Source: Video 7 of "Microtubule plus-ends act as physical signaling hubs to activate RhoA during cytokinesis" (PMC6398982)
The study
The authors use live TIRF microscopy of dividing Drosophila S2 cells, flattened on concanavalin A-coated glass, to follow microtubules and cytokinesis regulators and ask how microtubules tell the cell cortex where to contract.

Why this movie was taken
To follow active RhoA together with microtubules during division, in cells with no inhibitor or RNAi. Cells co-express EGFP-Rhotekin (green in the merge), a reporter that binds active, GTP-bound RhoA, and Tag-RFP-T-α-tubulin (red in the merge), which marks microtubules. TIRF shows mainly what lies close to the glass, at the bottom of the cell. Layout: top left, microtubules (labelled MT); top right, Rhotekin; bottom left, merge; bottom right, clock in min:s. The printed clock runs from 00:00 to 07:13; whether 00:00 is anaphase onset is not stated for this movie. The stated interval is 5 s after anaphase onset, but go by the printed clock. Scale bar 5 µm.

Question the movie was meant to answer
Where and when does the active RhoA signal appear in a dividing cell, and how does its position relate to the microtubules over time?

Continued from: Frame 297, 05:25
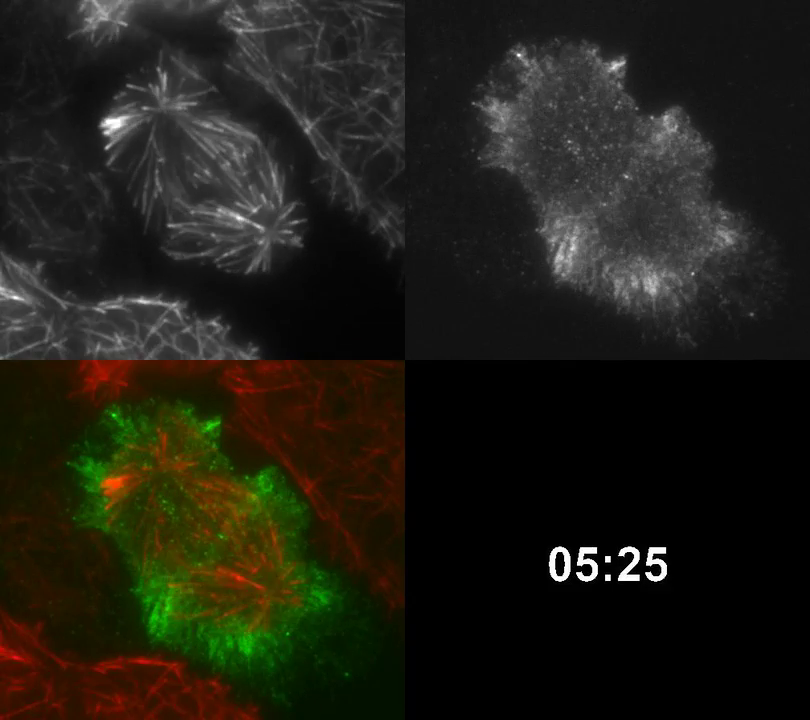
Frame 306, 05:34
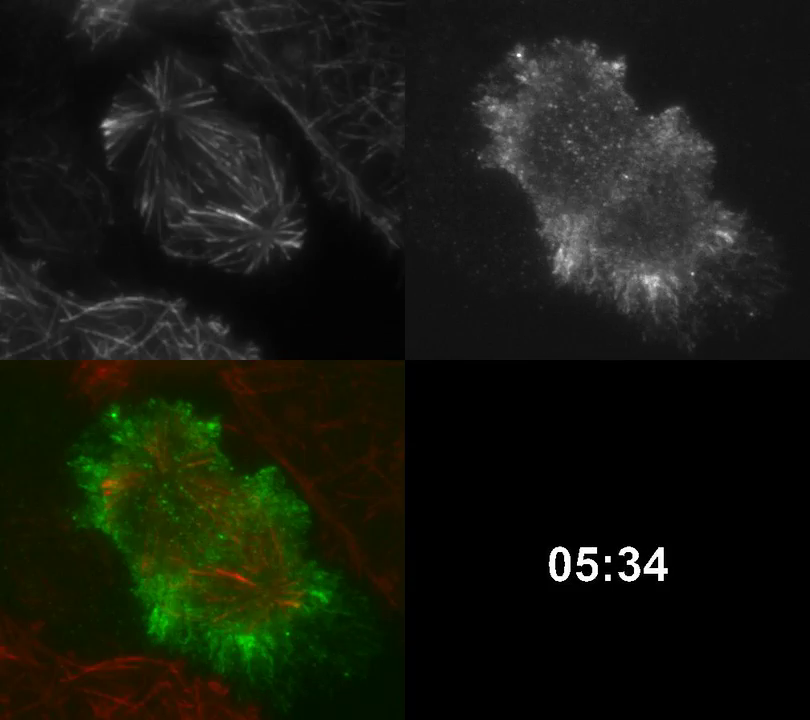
The cell strengthens its faint equatorial RhoA stripe as its two asters draw closer near the edge opposite the lobe. Rhotekin across the base between the asters rises by about a tenth by 05:31 and dips only partly by 05:34, while the base beneath the poles stays flat. A lasting RhoA zone is probably forming, though it is still faint.

From 05:31, first-aster fibres pointing toward the opposite edge meet or overlap the tips of the second-aster bundle. One fibre in that bundle stays bright at 05:34 although tubulin dims in the neighbours, so it has probably gained a partner or settled closer to the glass. Such contacts could become antiparallel overlaps, but polarity is unresolved. The first aster's lateral bundle splays into separate fibres and its polar fan partly returns, so the compaction noted at 05:25 was transient.

The margin moves the other way. The small focus on the lobe softens into diffuse signal by 05:31, and Rhotekin falls by about a tenth in the patch near the opposite equatorial edge and slightly beyond the second pole, where outward streaks persist. RhoA activity may be starting to shift from the margin to the equatorial base, although flattening folds could also dim the edge. No furrow begins.

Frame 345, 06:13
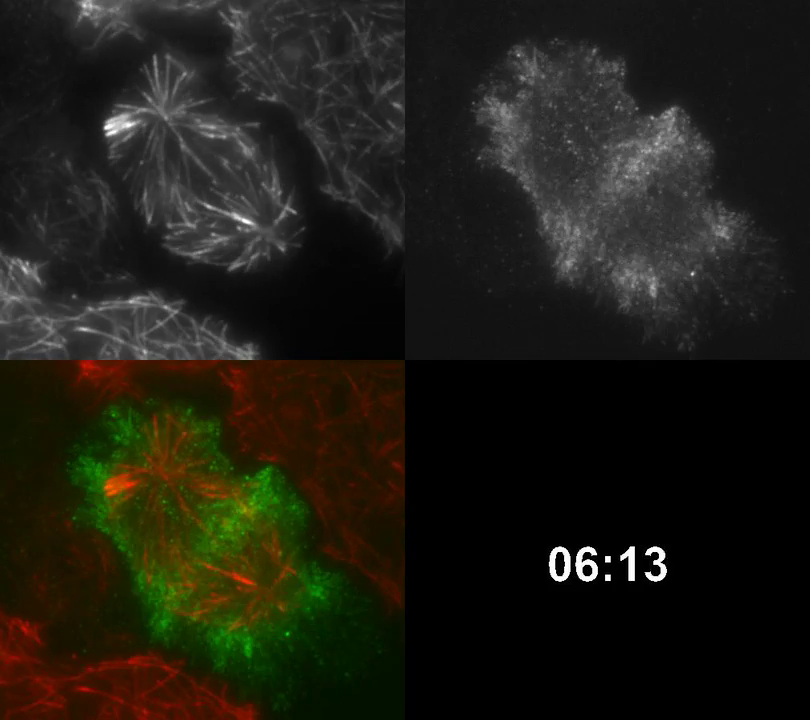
The cell now turns its faint equatorial RhoA signal into a distinct zone. The Rhotekin stripe across the base strengthens from about 05:40, becomes an unmistakable band by 05:52, and persists to 06:13, running from the lobe toward the opposite edge. Its lobe half gains about two thirds over 05:34 and the opposite half about a fifth, so the band is broadest and strongest on the lobe side. The signal rises on flat basal membrane while the base beneath the poles stays flat and the margin around the second pole dims, most of all near the opposite equatorial edge, so ruffling cannot explain it. RhoA-GTP is probably being produced locally by Pebble, and the loss at the margin may reflect reporter redistribution, flattening folds or reduced activity near the pole.

The band lies where microtubules from the two poles converge, and those arrays were linked by about 04:01, more than a minute before the first lasting rise. Resolved contact alone was therefore not enough; centralspindlin or Pebble probably had to accumulate there first, though neither is labelled. By 06:13 fibres crossing the centre look sparser, while the first aster's lateral and lobe-directed bundles remain. No furrow is evident, so RhoA focusing precedes visible ingression.

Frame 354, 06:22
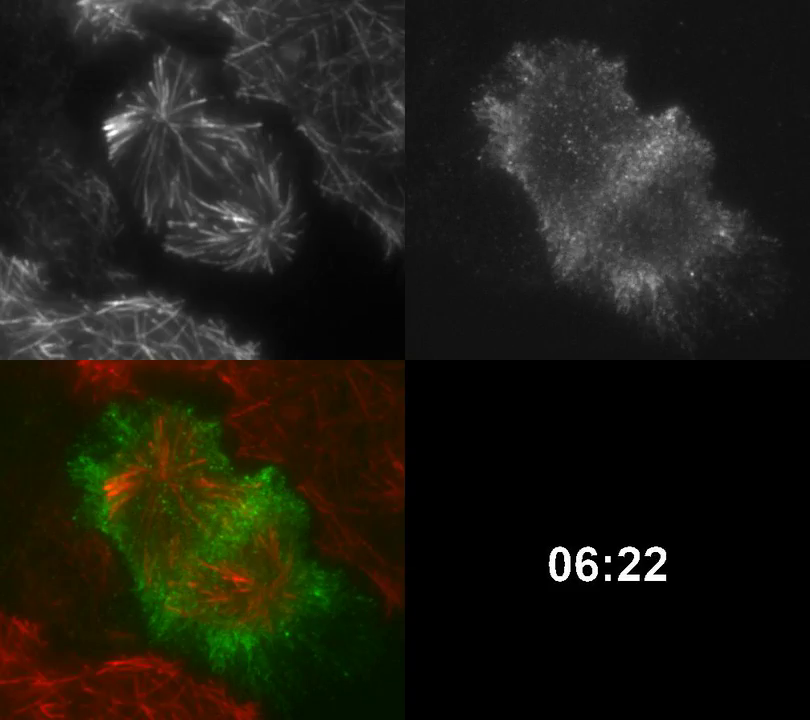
The cell maintains its equatorial RhoA zone over these nine seconds, so this is a sustained activation rather than one of the earlier margin fluctuations. The Rhotekin band keeps its position across the base, strongest toward the lobe and weaker toward the opposite edge, while the membrane beneath both asters stays comparatively dim. Pebble probably keeps reloading RhoA with GTP there against GAP-driven inactivation, although steady reporter intensity cannot reveal that turnover.

The microtubules are less static than the zone. The second aster's long bright fibre toward the first aster shortens or breaks into segments by 06:22, perhaps by depolymerizing or partly leaving the TIRF field, while its lobe-facing fibres become more conspicuous. Tubulin dims and recovers in the neighbours too, so overall brightness is not informative. Fibres from both poles still flank and enter the band, fitting a zone sustained by the array as a whole rather than any single microtubule. Neither edge shows clear ingression yet.

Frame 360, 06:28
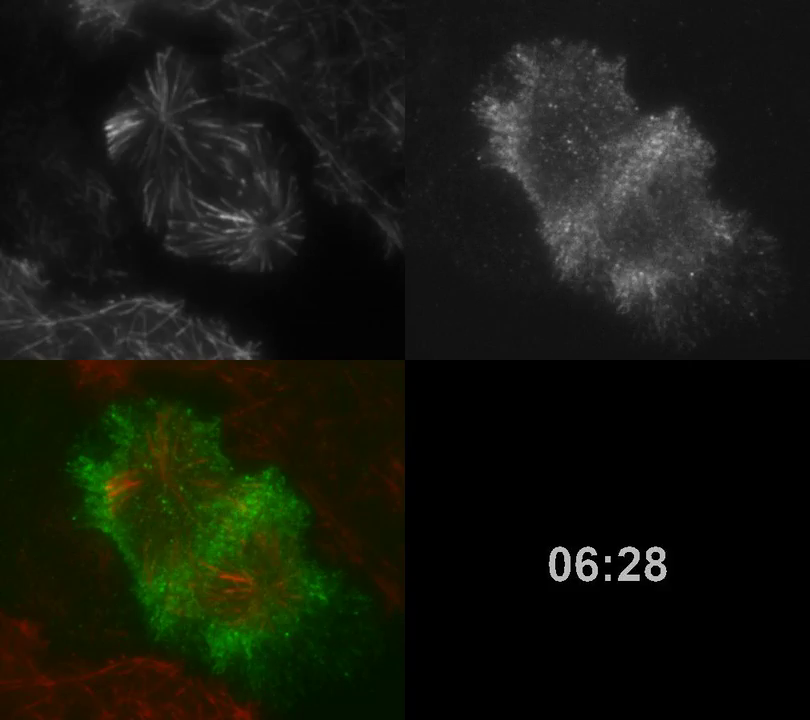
The cell keeps its equatorial RhoA zone switched on without clearly sharpening it. Rhotekin stays high across the base from the lobe toward the opposite edge. Over these six seconds the lobe half wavers by a few percent and the opposite half gains about as much, while the membrane beneath both poles stays comparatively dim. Continued Pebble-driven loading at the equator, with inactivation on either side, would hold such a contrast, although the reporter does not show turnover.

The second aster's long fibre toward the first is continuous again by 06:25, so the break I noted at 06:22 was probably a brief lift from the TIRF field rather than depolymerization. Short tubulin segments sit between the asters, near the lobe half of the band. They may be overlaps or plus ends touching down near the cortex. The fainter tubulin at 06:28 is shared with the neighbours, so it does not show array loss. Neither equatorial edge visibly ingresses.

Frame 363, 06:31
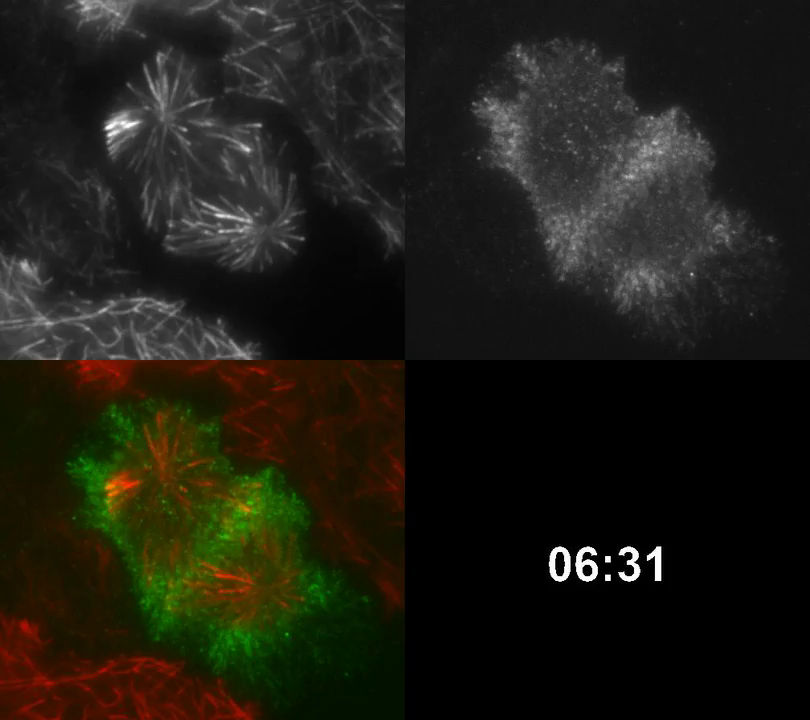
The cell holds its equatorial RhoA zone steady over these three seconds, and its asters keep their layout. Rhotekin still spans the base from the lobe to the opposite edge. The weaker half now reads as a more continuous stripe, partly because scattered bright puncta and the margin beyond the second pole are less prominent. That would fit RhoA-GTP staying confined to the equator, but the difference is within frame-to-frame flicker.

Tubulin brightens in the neighbours as well, so the sharper asters do not show polymerization. The lobe-directed first-aster bundle ends in especially bright tips inside the lobe half of the band, where the merge shows tubulin and Rhotekin overlapping. Plus ends there are well placed to deliver or retain centralspindlin and Pebble, though neither is labelled. The small tubulin spots nearer the second aster fade while the segments closer to the lobe persist, so those spots were probably brief contacts with the TIRF field. Neither equatorial edge visibly ingresses.

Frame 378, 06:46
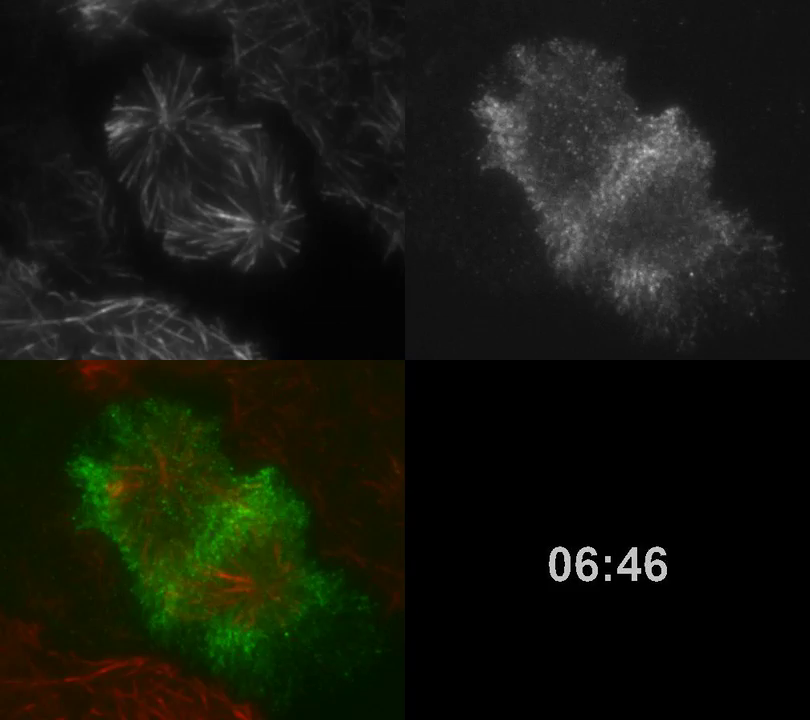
The cell consolidates its equatorial RhoA zone and evens it out. Rhotekin in the lobe half edges up and the opposite half gains about a tenth by 06:46, while the base beneath both poles stays flat. Local Pebble-driven loading, with inactivation on either side, probably maintains this contrast. Rhotekin also rises modestly at the margin beside the first aster's lateral bundle, but not beyond the second pole, and the old patch near the opposite equatorial edge keeps fading. So the rise is not a general brightening, although the patch at the bundle may hold its own RhoA-GTP or a ruffle.

Microtubules do not accumulate in step with the zone. The lateral bundle splays and loses its bright core between 06:37 and 06:43, before tubulin dims in the neighbours at 06:46, so this loss is probably local shortening or lifting from the glass. The short segments between the asters also fade by about 06:40, leaving resolved fibres mainly toward the two ends of the band. The zone therefore does not need dense basal microtubules along its whole length at every moment. Neither edge clearly ingresses.

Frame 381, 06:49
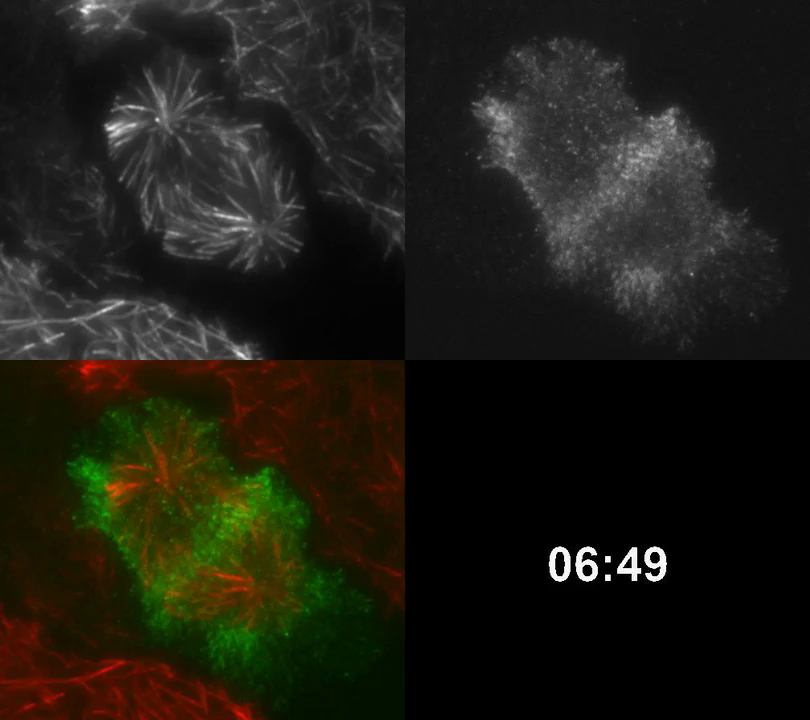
The cell keeps RhoA active across its equator over these three seconds, with no clear change in the zone's position or strength. Rhotekin still spans the base from the lobe to the opposite edge, and both halves hold their level within flicker, so activation and inactivation appear balanced for now.

Tubulin brightens in the neighbours too, so the asters have not suddenly polymerized. The better signal shows that the first aster's lateral bundle still has several bright fibres ending at the cell edge; the loss I noted at 06:46 was therefore at most partial or brief. It also shows that the middle of the band remains sparse in basal microtubules, with most fibres from the two poles converging toward its two ends. That supports a zone maintained by regulators already at the cortex, probably Pebble and centralspindlin, though microtubules above the TIRF field could still supply them. Neither edge visibly ingresses.

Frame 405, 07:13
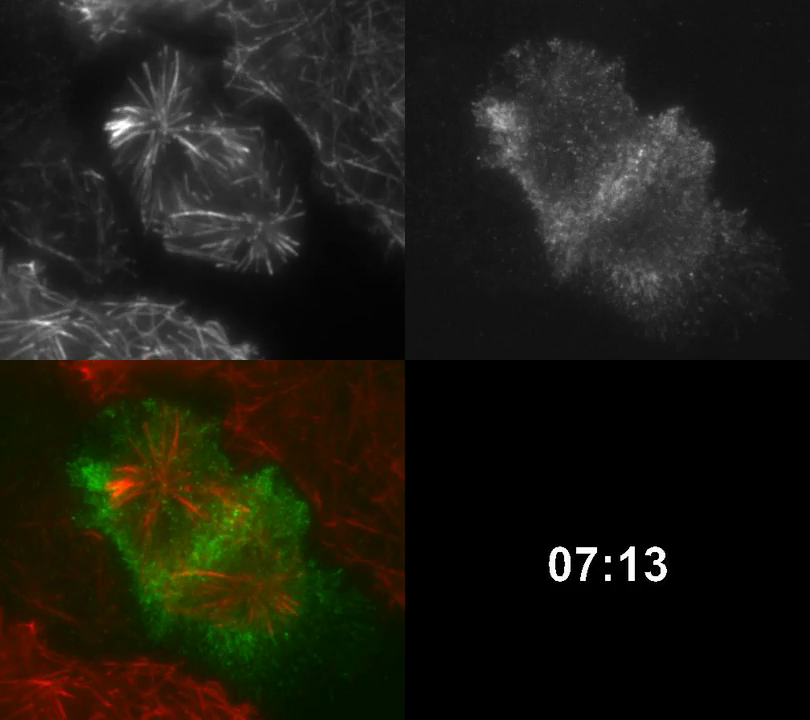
The cell evens out its equatorial RhoA zone while thinning one aster. Rhotekin peaks in the lobe half at about 06:55 and then declines by about a sixth, while the opposite half gains about a tenth over 06:49, so by 07:13 the band is a more uniform stripe from edge to edge. Its width across the middle stays near 3.5 µm, and the lobe's margin and the margin beyond the second pole fade. RhoA activation is probably spreading along the equator toward the opposite edge as it wanes near the lobe. Bleaching alone would not raise the opposite half.

The second aster loses most lobe-facing microtubules by 07:13, probably by shortening or lifting from the glass, while a long fibre toward the opposite edge persists. The first aster keeps its polar fan. The middle of the zone stays sparse in basal microtubules, strengthening the view that the cortex can hold it without dense local contacts.

The first aster's lateral bundle brightens from 07:01 beside a persistent marginal Rhotekin patch. That could be RhoA-GTP induced by polar plus ends, or a ruffle. Neither equatorial edge ingresses, so the movie ends with RhoA focused where the arrays converged, before a visible furrow.

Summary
The dividing cell rebuilds its microtubules first, gains RhoA activity in patches of its margin, and only later focuses it across the equator. At 00:00 one aster and a spindle fibre bundle reach the basal cortex, while Rhotekin forms scattered puncta. By 01:22 a second aster has filled out, probably after anaphase onset, and Rhotekin has nearly doubled where the first aster's lateral bundle reaches the edge. By 04:01 fibres from both poles run alongside one another near the equator. Marginal patches keep rising, and the one near the equatorial edge opposite the lobe peaks at about 04:43.

A faint rise between the asters is measurable by about 05:16 and traceable as a stripe by 05:25–05:31. It is a distinct band by 05:52 and persists to 07:13, becoming more even from edge to edge without narrowing. As it grows, the patch near the opposite edge falls to about a third of its 05:16 level by 07:01. From other work, microtubules help centralspindlin and Pebble gather at the cortex, where Pebble loads RhoA with GTP to drive ring assembly. Those regulators are unlabelled here, and the movie ends before furrowing.

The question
The movie answers partly. Active RhoA, as reported by Rhotekin, appears first in marginal patches from about 00:50 and then in a band across the basal equator between the two asters, faintly at about 05:16, distinctly by 05:52 and still present at 07:13. Microtubules precede the band, which forms where the arrays meet; fibres flank and enter it mainly toward its ends, while its middle is sparse in basal microtubules (06:49, 07:13). Some marginal patches sit at microtubule tips, others beyond the resolved tips. The movie cannot show that microtubules cause the activation, that tips touch the cortex, or how long after anaphase onset it occurs.

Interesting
1. The basal band appears more than a minute after the arrays converge (04:01 versus about 05:16), although in S2 cells Ect2 and then RhoA can respond within seconds of plus-end contact (PMC6784142). Regulators may need time to accumulate on these microtubules. I am confident of the order in this cell, less so of the cause. Imaging Pebble or centralspindlin with Rhotekin and a chromosome marker would test it.

2. The band persists and evens out although its middle has few basal microtubules. The cortex may hold active RhoA through local regulators and feedback. I am moderately confident, since TIRF misses microtubules higher up. Acute microtubule depolymerization after band formation, or volumetric imaging, would test it.

3. Rhotekin rises at the margin as the first aster's lateral bundle arrives (00:40–01:22) and is still high there at 07:13. Polar plus ends may activate RhoA away from the equator, as reported for early anaphase in S2 cells before this signalling is lost near the poles (PMC6784142). In the study's MKLP1-depleted example cell the margin stays dimmer than the interior throughout and no band forms, which argues against folding alone, though it is one cell and its mitotic stage is uncertain. My confidence is moderate. A membrane marker, a Rhotekin mutant that cannot bind RhoA, and local ablation of the bundle would separate RhoA-GTP from ruffling.

